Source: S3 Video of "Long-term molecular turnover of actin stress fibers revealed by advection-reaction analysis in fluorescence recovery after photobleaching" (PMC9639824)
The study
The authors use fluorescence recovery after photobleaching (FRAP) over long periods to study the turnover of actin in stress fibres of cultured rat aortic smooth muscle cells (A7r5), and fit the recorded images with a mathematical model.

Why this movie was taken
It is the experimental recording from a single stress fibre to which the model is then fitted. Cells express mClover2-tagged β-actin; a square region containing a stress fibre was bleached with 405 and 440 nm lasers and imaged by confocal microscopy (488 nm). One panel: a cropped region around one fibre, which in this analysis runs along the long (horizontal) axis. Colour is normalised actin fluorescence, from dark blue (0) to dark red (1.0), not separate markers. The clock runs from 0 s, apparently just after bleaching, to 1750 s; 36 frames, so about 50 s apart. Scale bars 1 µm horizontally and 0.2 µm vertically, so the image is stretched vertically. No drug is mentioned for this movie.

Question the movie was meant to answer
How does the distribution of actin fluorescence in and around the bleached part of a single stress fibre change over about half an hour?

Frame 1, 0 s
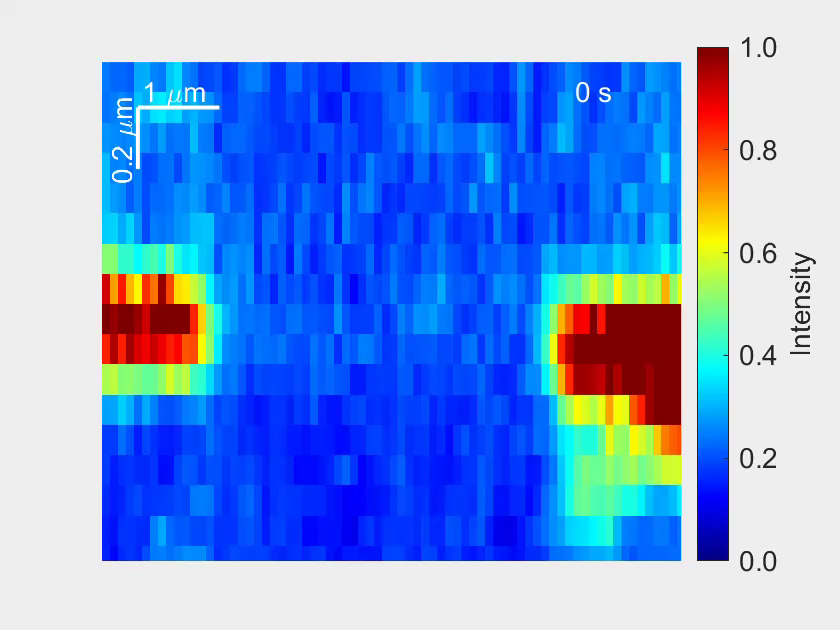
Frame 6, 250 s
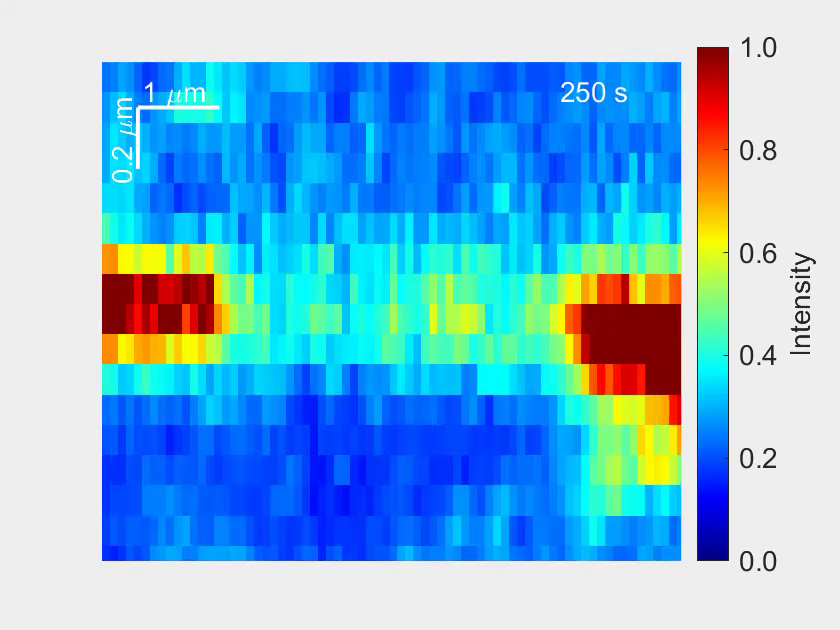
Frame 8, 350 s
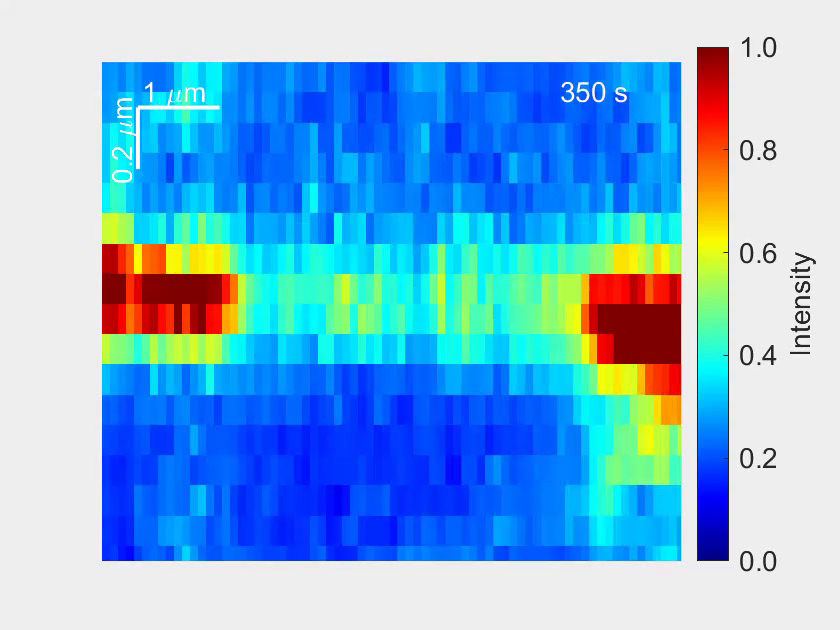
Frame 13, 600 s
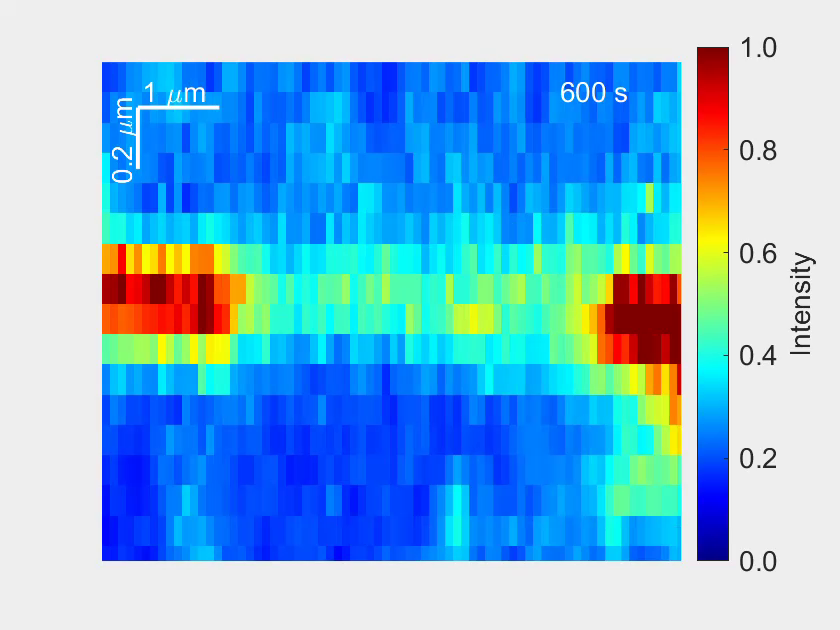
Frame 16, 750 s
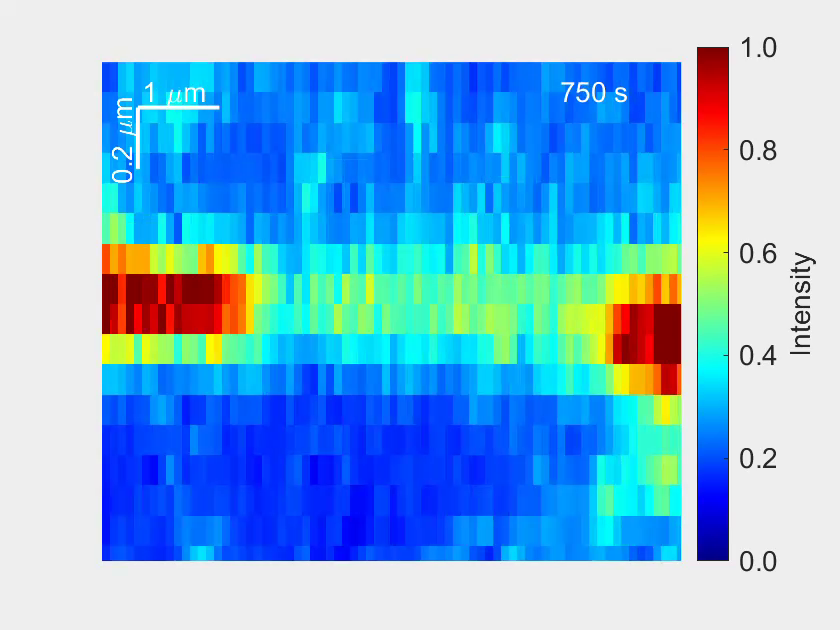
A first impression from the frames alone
The stress fibre moves lengthwise by about 1.4 µm while its actin is exchanging. Seen: both borders move the same way, toward the presumed neighbouring bundle, while faint structures close to the fibre stay within about 0.1 µm. The gap stays about 4.3-4.5 µm long. Known: FRAP of stress fibres is usually read as in-place exchange, and retrograde flow and assembly at adhesions can move fibres. Inference: something must add or pay out cable behind this segment and take it up ahead of it, for example assembly at an adhesion, an adhesion that slides, or a more contractile region outside the crop. A FRAP curve from a fixed region would count this motion as recovery.

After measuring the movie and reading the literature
Stress fibre slides lengthwise while exchanging its actin
In one cell, a bleached stretch of a contractile actin cable slides about 1.4 micrometres along its own length in half an hour while also refilling with fresh actin, which is what the source paper set out to model.

The observation holds for the one fibre recorded (1 of 1). What cannot be tested comes first: neither fibre end nor any adhesion, bead or substrate mark is in the crop, so the cause of the motion is open, and no other movie of the paper holds an independent fibre.

After the colours were turned back into numbers, the left edge of the bleached stretch moved from 1.28 to 2.76 um at 8.2e-4 um/s. The right edge, followable only in frames 1-24, moved at 6.4-7.5e-4 um/s, while the left moved at 6.3e-4. The stretch stayed 4.3-4.6 um long; one measure shows a lengthening of 0.14 um and the other none. Speckles of new actin inside it moved the same way, at 0.9-1.0e-3 um/s. Texture in the unbleached left part gave no usable answer.

Was it the stage or the cell? Of six bands beside the fibre, five peak at 0-2e-4 um/s, and an artificial fibre-like drift put into them was recovered as 5-10e-4. The sixth has too little structure. Whole-frame drift therefore does not explain the shift, but the upper bands allow up to about 0.35 um of common drift, so the first reader's 'within about 0.1 um' is too tight. The lower right branch moves with the fibre, and the bright patch at the right is largely the fibre's own continuation.

The best explanation is slow lengthwise transport of the fibre with actin exchange at the same time. Supply of cable at one end and uptake at the other is a fair inference and no more. A fixed measuring region does count motion as recovery, but modestly here: 0.618 against 0.543 in a region moving with the fibre, about 15% of the rise.

None of this is new. The source paper was written to separate these effects. It says of this movie that the intensity 'was obviously spatially shifted due to the local advection', plots it in Fig 4B, fits it in Fig 4C and shows in Fig 4D that the fit worsens without motion. Fig 1 makes the fixed-region point. Fig 5 shows faster motion with blebbistatin or latrunculin, mostly along the fibres, so part of the proposed test is done. Lengthwise flow in stress fibres was known from bleach and photoactivation marks.

What remains is small: the fitted model gives the whole crop one velocity, whereas this fibre slides past most of its surroundings. Adhesions, beads and the uncropped recording would be needed. The result should score low.

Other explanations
1. Stage drift or whole-cell movement explains the whole shift, about 4%. Against: 5 of 6 neighbouring bands move far less, under a test that recovers injected drift in those bands. For: 3 bands show 1-2e-4 um/s in the same direction, so a minor share of common drift is possible; the bands are faint and unidentified, and could be fixed to the membrane or substrate while the whole cytoskeleton slides.
2. Bright actin spreading from the left border only, about 1%. Against: the right border retreats too and the gap holds.
3. Stretching of the segment instead of translation, about 5%. Against: gap change at most 0.14 um in 1150 s. For: the erf measure does show that lengthening at about 3 SE; the threshold measure does not.
Source of motion, open: polymerisation at an adhesion, a sliding adhesion, or a more contractile region to the right; nothing here separates them. For scale, elongation from adhesions in U2OS is about 0.02 um/min for ventral and 0.26 um/min for dorsal fibres; here 0.04-0.05 um/min. Faster advection with blebbistatin in the source argues against simple dependence on myosin pulling.

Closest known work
Nearest: PMC9639824, the source (opened): same movie, same motion, same fixed-region warning. What is left as new: only the check against neighbouring structures, in one fibre.
PMC4714978 (opened, passages): bleach and photoactivation marks show elongation from adhesions, ~0.26 um/min dorsal and ~0.02 um/min ventral, in U2OS; fibre ends visible there.
PMC11347286 (opened, passages): review of myosin-driven actin and myosin flow along stress fibres.
PMC3312244 (opened, passages): review of stress fibres elongating from adhesions toward the cell centre.
PMC8610420 (opened, passages): treadmilling stress fibres in migrating fly cells; different geometry.
PMC9536589 (opened, passages): FRAP model for transported filaments, applied to vimentin.
PMC8121067 (opened, passages): inhibitor effects on myosin flow and fibre contraction; peripheral.

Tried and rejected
First decoding misplaced the image rows; redone. First scan of the surroundings could be biased to zero speed by fixed overlay text and had no drift control; repeated inside text-free windows with injected drift, which kept 5 of 6 bands, moved the upper peaks to 1-2e-4 and left row 11 unusable. First fibre-texture scan could be contaminated by the borders; repeated with masking. Right border after frame 25 discarded. Lengthening of the gap not claimed: two measures disagree. Unbleached left texture uninformative. Latrunculin movie S5 is not a control for this.

